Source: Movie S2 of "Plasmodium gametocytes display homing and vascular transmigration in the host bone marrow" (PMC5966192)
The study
The authors infect mice with the rodent malaria parasite Plasmodium berghei and use intravital microscopy to examine where the different blood stages are found and how they behave in tissues, with a focus on gametocytes, the sexual stages that are transmitted to mosquitoes and that live inside red blood cells.

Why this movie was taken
It follows a single gametocyte in a living, anaesthetised C57BL/6 mouse, 24 hours after infection. The parasite expresses mCherry (red). FITC-dextran, a fluorescent tracer, was injected intravenously to visualise the bloodstream; it is presumably the signal displayed in blue, although the legend does not state the colours. The solid curved arrow marks the direction of blood flow; the small arrowhead appears to point out the followed gametocyte. The legend does not name the organ; the text cites this movie for bone marrow, spleen and liver. Single panel, 512 by 512 pixels, about 100 frames 0.5 s apart, with a printed clock from 0.0 to 49.5 s. Scale bar 20 µm.

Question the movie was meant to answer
Does the gametocyte change position over time, and how does any movement relate to the marked direction of blood flow?

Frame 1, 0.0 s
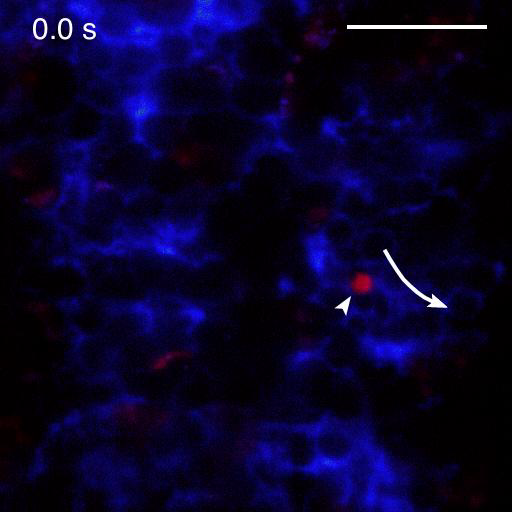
The system is a blood-perfused organ holding a malaria parasite inside a red blood cell. Plasma carrying FITC-dextran percolates in an irregular mesh around unlabelled rounded cells, which exclude the tracer and so appear as dark discs. This leaky, crowded architecture would suit the sinusoids or cords of bone marrow or spleen, and it resembles the bone marrow in the authors' companion dextran movie, though one frame cannot settle the organ. Some tracer may already lie outside vessels: in mouse marrow, injected nanoparticles can enter the parenchyma through fenestrated sinusoids (PMC5735140).

The mCherry-expressing gametocyte is a compact round body about 3 µm across, small enough to sit inside a mouse red cell whose own outline is not resolved. Fainter, irregular patches in the same channel could be out-of-focus parasites, parasite material in phagocytes or autofluorescence. Its maturity is not shown: in mature P. berghei gametocytes the parasite surface and the red-cell membrane largely coincide (PMC5824807), so a body this small is either not yet full-sized or cut off-centre by the optical section. To reach a mosquito, it must eventually be in circulating blood.

The experiment asks whether the infected cell is swept along by plasma, held by adhesion or tight spaces, or able to shift independently of flow. At the start, the gametocyte lies in a dimly tracer-filled space among other cells, beside the marked flow path. It is sharp and round rather than smeared, which argues against fast transport during the scan but says nothing yet about slower movement.

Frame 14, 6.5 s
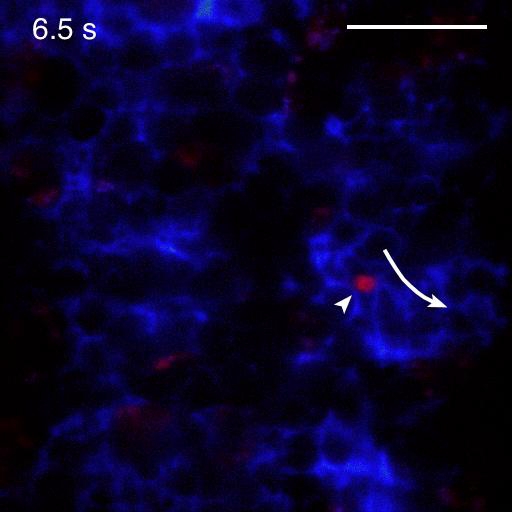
The gametocyte is holding its place while blood continues to pass beside it, but it rocks as it does so. Over 6.5 s its net shift is under half a micrometre, no more than the surrounding tissue moves, so it has made no clear progress along the marked flow. In between it dips upstream by about 1 µm, most clearly at 2.5 s, returns each time, and overshoots downstream by about half a micrometre at 6.0 s. Part of this follows a tissue movement that recurs every 2.5 s or so, probably breathing. In the adjoining space the tracer-filled gaps and dark cell profiles keep rearranging, as expected if blood cells are moving through the plasma there. Much of the mesh farther away keeps its layout.

A freely suspended infected cell in that stream should have been carried off, so something is probably restraining this one: adhesion to a vessel wall or stromal cell, wedging in a narrow gap, or a position just outside the current. The frames cannot separate these. The parasite's profile alternates between round and slightly oval, which could reflect rocking, mild deformation or motion during the scan, and is not evidence of active migration.

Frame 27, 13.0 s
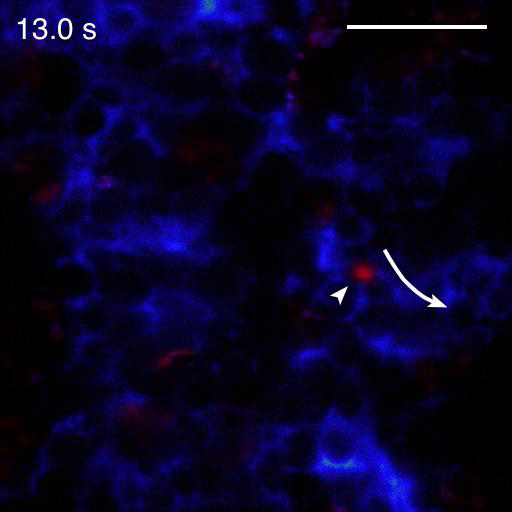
The gametocyte has started to shift, and the shift is against the marked flow. It has moved about 1.5 µm back toward the upstream side, while nearby tissue landmarks moved only about half a micrometre and in a somewhat different direction, leaving roughly 1 µm of displacement of its own. Progress is uneven: little in the first two seconds, most between about 8.5 and 11 s, then a brief slip back and partial recovery. The net shift is only slightly larger than that wobble, so it remains tentative.

Tracer-filled gaps and dark cell profiles beside it keep changing, so the stream is still running and simple drag would push the infected cell the other way. Active deformation of the parasite or its host cell could carry it upstream by gripping a wall or neighbour. However, recoil of a tether, a local eddy or nudging by passing cells could also produce a micrometre-scale move. Sustained upstream progress would argue for active motility.

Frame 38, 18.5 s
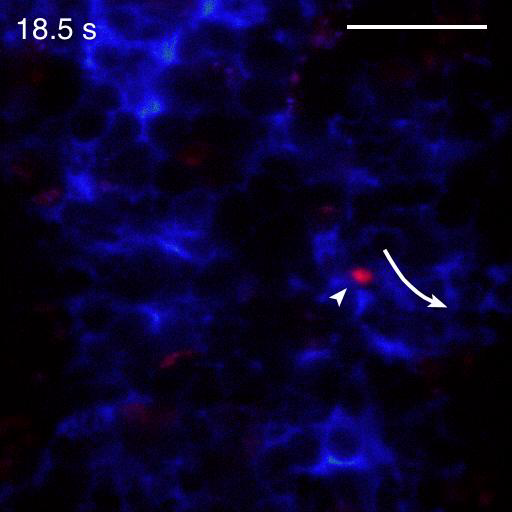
The gametocyte now makes its largest move against the marked flow. After holding its earlier offset to about 14 s, the infected cell shifts upstream by 1 µm or more between 14.5 and 15.5 s, then settles roughly 2 µm upstream of where it began, relative to the tissue, from 16.5 to 17.5 s. By 18.5 s it has drifted back downstream by only a few tenths of a micrometre. The surrounding tissue creeps slightly the opposite way, so drift of the organ cannot explain the offset. Its signal dims at 15.0 to 15.5 s, when the tissue makes one of its recurring, probably breathing-related, jerks, so the very peak is partly a change in depth; the offset that remains afterwards is real.

Plasma drag alone would push the cell downstream, so something opposes it: active deformation against a wall or neighbour, recoil of a tether, a local eddy, or a push from passing cells. The move came as one short step and did not continue, which fits a cell repositioning around a restraint at least as well as steady crawling.

Perfusion elsewhere is uneven. Tracer-rich plasma fills the gaps between dark cells far from the gametocyte from about 17.5 s, while a bright strip in another part of the tissue fades by 16 s. Blood cells and plasma are probably redistributing through intermittently filled channels, although a focus shift could contribute.

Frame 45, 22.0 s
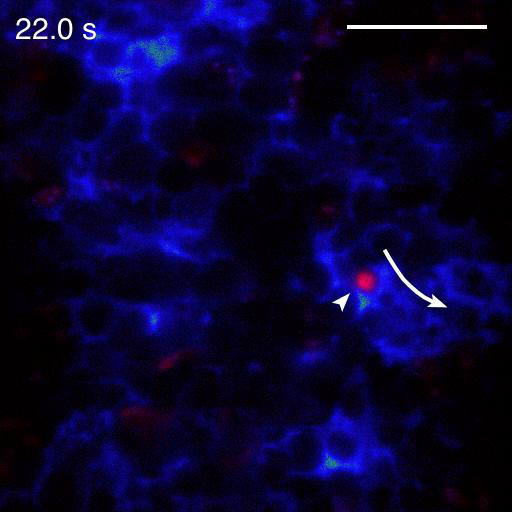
The gametocyte now gives back most of its earlier upstream offset. It rocks within about 1 µm until 21 s, then steps about 1 µm in a broadly downstream direction by 22 s. Nearby tissue landmarks barely share this step. The infected cell has thus edged upstream, held there for several seconds and returned, which resembles movement around a restraint more than continuing upstream migration. Its dimming at 20.5 s falls in step with the recurring tissue movement, so it is probably a brief change in depth and not rotation.

The step coincides with a change in its surroundings: from 21.5 s, FITC-dextran-rich plasma brightens beside the infected cell, and the adjoining channel fills more clearly around dark cells. Plasma therefore probably reaches the gametocyte's space, making a position fully isolated from the current less likely. A local pulse of flow or passing cells could have pushed it downstream while a tether or narrow gap kept it from being swept away. Active movement remains possible, and a slight depth change could contribute because parasite and tracer brighten together.

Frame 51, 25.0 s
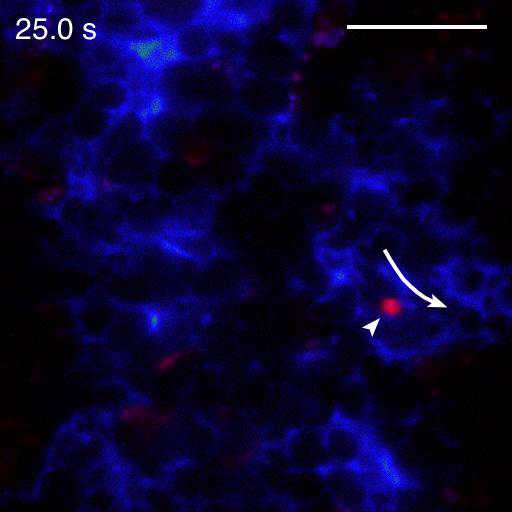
The gametocyte has left its holding spot and is travelling downstream. It moves about 5 µm in 3 s, roughly along the marked flow, while stationary tissue landmarks return to nearly the same places. Almost still until 22.5 s, it then covers about 0.9 to 1.5 µm per half second through 25.0 s, with no return stroke. The step at 22.0 s therefore looks like the start of release, and the restraint was temporary.

Passive carriage is the simplest explanation: a tether slipped or a passage opened, and plasma drag took over. At about 2 µm/s on average, with steps up to about 3 µm/s, it is slower than free blood flow typically measured in sinusoids, so the infected cell may be dragging on a wall, squeezing between neighbours or sitting in a slow stream. Active crawling with the current remains possible. It dims at 23.0 to 23.5 s, in step with the recurring tissue movement, so a brief focus shift is the likeliest cause; tumbling or deformation could add to the oval profile that follows. The FITC-dextran-rich patch beside its former position has faded as local blood cells and plasma rearrange.

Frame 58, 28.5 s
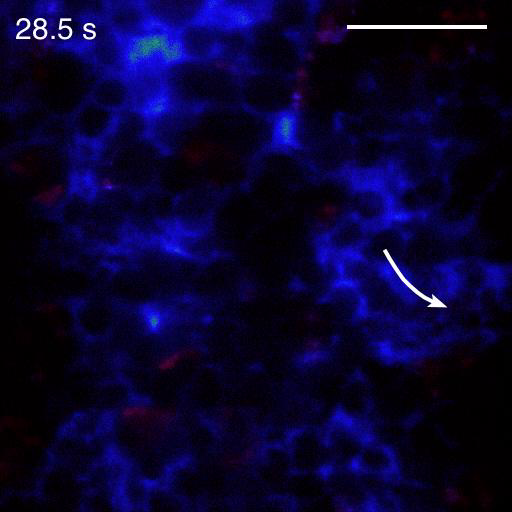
The gametocyte's release has carried it out of the imaged plane, still heading downstream. It advances about 1.6 µm by 25.5 s, tilts into an oval and slows to roughly 0.6 µm in the next half second, then covers about 4 µm by 27.0 s. About 3 µm of that falls in the last half second, the fastest step so far at close to 6 µm/s, although its mCherry signal is by then faint and spread out. By 27.5 s it is gone. Stationary landmarks and faint mCherry patches persist, so a whole-field focus change is unlikely. The infected cell probably followed a channel out of plane; a faster sideways sweep is also possible.

This stop-and-go progress that ends in acceleration suggests intermittent contact with walls or neighbours while plasma drags the cell along, though active deformation could help it past tight spots. Behind it, FITC-dextran-rich plasma pools upstream at 27.0 to 27.5 s, then thins into gaps around dark cells, so local perfusion continues.

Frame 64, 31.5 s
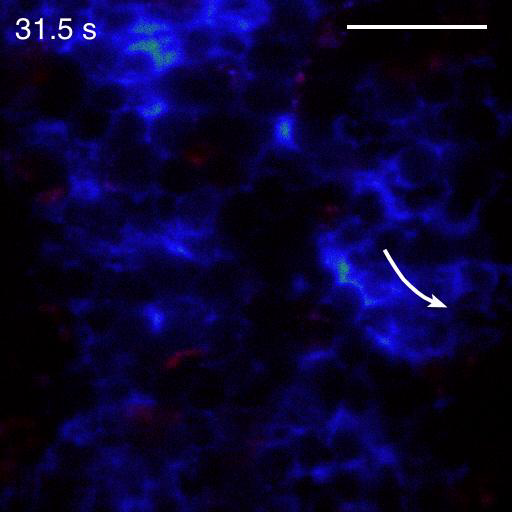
The gametocyte has not come back: its compact mCherry body is absent throughout these 3 s, so it shows no return like its earlier rocking. It may be travelling on or lodged just out of plane. The faint mCherry patches stay put, marking them as stationary background rather than passing parasites.

Blood keeps moving through the channel it used. FITC-dextran-rich plasma pools on the upstream side of the marked path from 29.5 s and is strongest at 30.0 s. By 30.5 s it is split into two patches about 4 to 5 µm apart, it merges again at 31.0 s, and it thins to a strip between dark cells at 31.5 s. Blood cells are probably displacing plasma as they pass or pause at a narrow point, although small depth shifts could add to this. The pattern changes too much within each half second to track individual cells, whereas bright pockets in the tissue nearby hold their positions. The current is therefore local and still capable of dragging an infected cell along.

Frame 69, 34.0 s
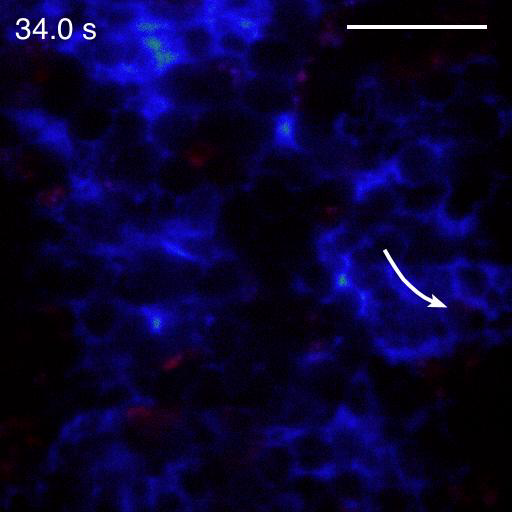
The gametocyte is still missing as a compact body, so it has now been out of view for about 6.5 s with no sign of the back-and-forth movement it showed before release. Whether it has travelled on for good or is moving or lodged just out of plane cannot be told from one optical section.

Blood still passes through the channel in an uneven stream. FITC-dextran-rich plasma swells into a broad pocket upstream at 32.0 to 32.5 s, shrinks by 33.0 s, briefly partly refills, then shrinks again by 34.0 s. Because the pocket recurs at nearly the same site, it is probably a fixed gap or widening that passing blood cells alternately block and expose, not a plug of plasma travelling downstream. Dark profiles inside the channel rearrange, while a curved strip of plasma stays along its outer edge, probably marking the vessel margin.

Far from this channel, plasma fills another gap from 33.0 s and remains there, consistent with local, intermittent perfusion.

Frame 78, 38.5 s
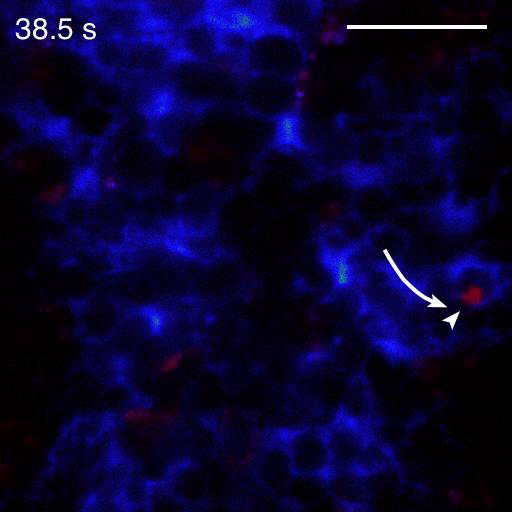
The gametocyte is back, at the downstream end of the marked path. A faint mCherry smear there from about 34.5 s becomes a compact round body by 37.5 to 38.5 s, so the infected cell has probably travelled below or above the imaged plane and is now rising into it. It reappears about 6 to 7 µm from where it faded, 7.5 s later, so its average pace out of sight was below 1 µm/s and it must have slowed after its last fast step. The authors' arrowhead marks it again from 36.0 s, but its track was broken and another infected cell cannot be strictly excluded.

It advances only about 1.4 µm between 34.5 and 37.5 s, then nearly stops, suggesting renewed contact with a wall or neighbour. It now sits at one side of a dark disc rimmed by FITC-dextran. The disc was there before the parasite sharpened, so it could be a neighbouring cell or the host red cell itself.

Upstream, plasma fills the familiar pocket from 36.0 s, supporting a fixed widening. Next to the path, a crescent of tracer thickens as the dark cell it cups shifts away, so an uninfected neighbour is also moving slowly here.

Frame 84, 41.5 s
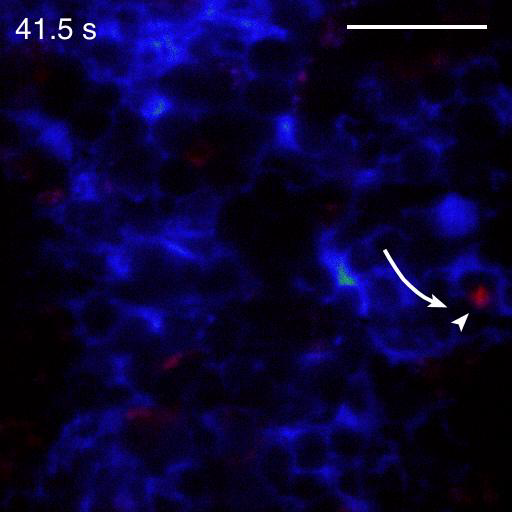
The gametocyte is largely held up again while blood keeps moving nearby. It creeps only about 1 µm farther downstream in 3 s, with almost no progress of its own until 40.0 s and an advance of nearly 1 µm by 41.0 s, whereas its fastest earlier step reached about 6 µm/s. Nearby tissue landmarks wobble by up to about half a micrometre, which accounts for its apparent step at 39.0 s, but the later drift is probably real.

The parasite stays at the lower edge of the dark, FITC-dextran-rimmed disc, which is roughly 5 to 6 µm across. That size and lasting association fit the host red cell with the parasite off-centre, but a neighbouring cell that blocks its way would look similar.

Upstream, the plasma pocket is large at 39.0 s, shrinks by 40.0 s and refills by 41.5 s, so blood cells are probably still passing there. Beside the path, the notch left by a slowly withdrawing dark cell closes, and plasma now fills a rounded gap of about 6 to 7 µm. The infected cell is therefore more likely slowed by adhesion or a tight space than by stopped perfusion, though local flow around it is not resolved.

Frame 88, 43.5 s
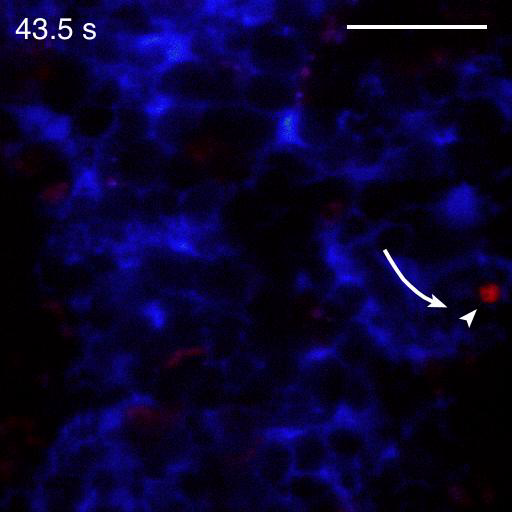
The gametocyte is still being let downstream slowly, and its creep picks up slightly. It moves about 1.4 µm in 2 s: roughly a quarter of a micrometre in the first half second, then about 0.5 µm per half second. Several tissue landmarks drift about half a micrometre in a similar direction, so its own progress is nearer 1 µm, but it has no upstream stroke. Weak drag against a grip or tight gap still explains this better than free transport, while slow crawling with the current remains possible.

The parasite sharpens into a compact body, changing from slightly oval to irregular to round, perhaps as it rotates or rises into focus. The FITC-dextran rim around the dark disc flattens by 42.5 s and opens into a broad arc by 43.5 s. That loosens my reading of the disc as the host red cell, unless that cell tilted or deformed; a shifting neighbour fits too.

Upstream, the plasma pocket thins while plasma redistributes along the channel's outer edge, so local flow probably continues.

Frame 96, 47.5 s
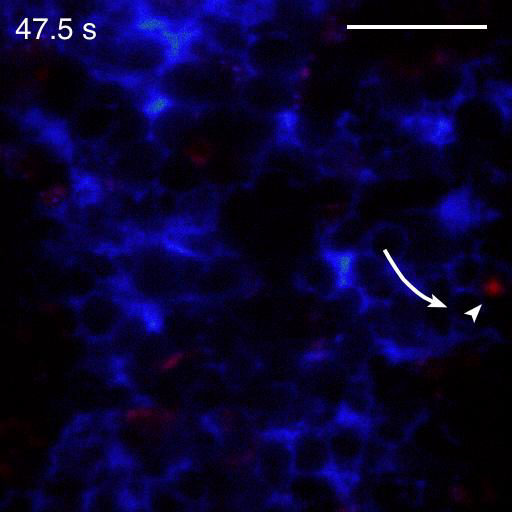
The gametocyte is slowed again, so the faster creep at the end of the last interval did not last. It stays nearly still from 44.0 to 45.0 s, then advances about 1 µm by 47.0 s and stalls. About half of that step is shared by tissue landmarks, so its own gain is nearer 0.5 µm. The parasite keeps edging onward, now curving slightly as if the channel bends beyond the marked path, with no clear upstream stroke. Weak drag past a grip or narrow gap remains the simplest explanation; slow crawling with the current is still possible.

Its mCherry body shrinks and dims at 47.5 s, probably because it rotates or shifts in depth. Beside it, dark cells outlined by FITC-dextran rearrange, and a smaller ring now lies on its upstream side, which further weakens the dark disc as its host red cell.

Upstream, the plasma pocket brightens by 45.0 s, thins at 46.0 s and is bright again at 47.5 s, so blood cells probably still pass there while the parasite is retained.

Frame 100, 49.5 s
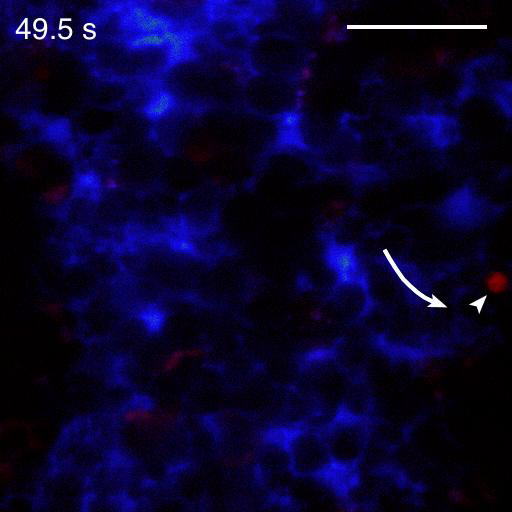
The gametocyte ends the movie still held beside moving blood. It stays in place within the jitter until 49.0 s while its mCherry signal keeps fading, to about half its earlier level, so it sits partly out of focus. Its final shift of about 0.7 µm is matched in size and direction by a nearby FITC-dextran-filled pocket, so it is probably mostly tissue motion. The parasite then sharpens into a round body about 3 µm across as other structures change focus, including the small ring on its upstream side, which fades. The fading was therefore a change in depth and not departure.

Upstream, plasma stretches downstream through the familiar pocket at 48.0 s, wraps around dark profiles by 48.5 s and collects again at 49.5 s, so blood cells probably still pass.

Over the whole movie, the infected cell resisted the flow for about 21.5 s, rocking and edging up to about 2 µm upstream relative to the tissue, then moved downstream in bursts and pauses. Plasma drag against intermittent adhesion or tight gaps explains the second part most simply. The small upstream excursion needs an extra force, such as active deformation, tether recoil or pushing by neighbours, and this movie cannot say which.

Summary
The gametocyte, inside a red blood cell, sits in a crowded blood-perfused tissue where plasma carrying FITC-dextran threads between cells that exclude it. For about 21.5 s it resists the blood moving beside it: it rocks by about 1 µm and edges upstream, reaching a held offset of roughly 2 µm relative to the tissue at 16.5 to 17.5 s, most of which is given back by 22.0 s. It then releases and travels downstream about 5 µm by 25.0 s, at about 2 µm/s, and speeds up to a last step of nearly 6 µm/s before leaving the imaged plane at 27.5 s. It probably re-emerges farther along the marked path from 34.5 s, sharpens by 38.5 s, and creeps with pauses until 49.5 s. Plasma pockets upstream keep filling and thinning meanwhile, so blood probably still passes. The simplest mechanism for the downstream part is plasma drag opposed by intermittent adhesion or tight gaps. The upstream part needs some other force: active deformation, tether recoil, a local eddy or pushing by neighbours. Such holding would delay return to faster circulation, where mosquitoes could take the parasite up.

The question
Yes, the gametocyte changes position, in two phases. It first moves slightly against the marked flow (compare 0.0 and 17.0 s: about 2 µm, after allowing for just under 1 µm of tissue drift the other way). It is then carried with the flow (22.0 to 27.0 s) and creeps on (38.5 to 49.5 s), curving beyond the arrow. If the reappearing cell is the same one, it ends about 19 µm from its start, or about 17.5 µm relative to the tissue. The movie answers position and direction clearly for the visible segments, but only partly overall: the track is broken for 7.5 s, one plane misses depth, a recurring and probably breathing-related movement adds jitter and dimming, and active motility cannot be separated from passive pushes.

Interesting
1. The gametocyte edges upstream, holds, and lets go around 21.5 to 22.5 s as plasma brightens beside it (0.0, 17.0, 22.0, 25.0 s). A flow pulse may break a weak bond or open a gap. The offset and timing are fairly secure, the cause is not. Test with faster volumetric imaging, labelled endothelium and host red cells, and adhesion blockade; compare asexual stages and uninfected cells.

2. Near the channel, a tracer crescent cupping a dark cell (31.5 s) fills into a rounded pocket about 6 to 7 µm across (41.5 s) and persists, fainter, at 49.5 s. The dark cell's gradual withdrawal suggests plasma filling the space it leaves, so slow, hindered movement here may not be special to the infected cell. Confidence is moderate for the filling, low for the wider meaning. Test with red-cell and endothelial labels in three dimensions.

3. Tracer recurs at one upstream pocket (31.5, 41.5, 49.5 s), suggesting a fixed widening or bottleneck that could regulate infected-cell passage. The authors' companion bone-marrow movie reads bright, growing accumulations as vascular leakage; here the signal rises and falls within a second, which fits passing cells better than simple build-up, though some leakage may add to it. Confidence is moderate for the site, low for its role. Test by mapping labelled red-cell speeds and dwell times there.

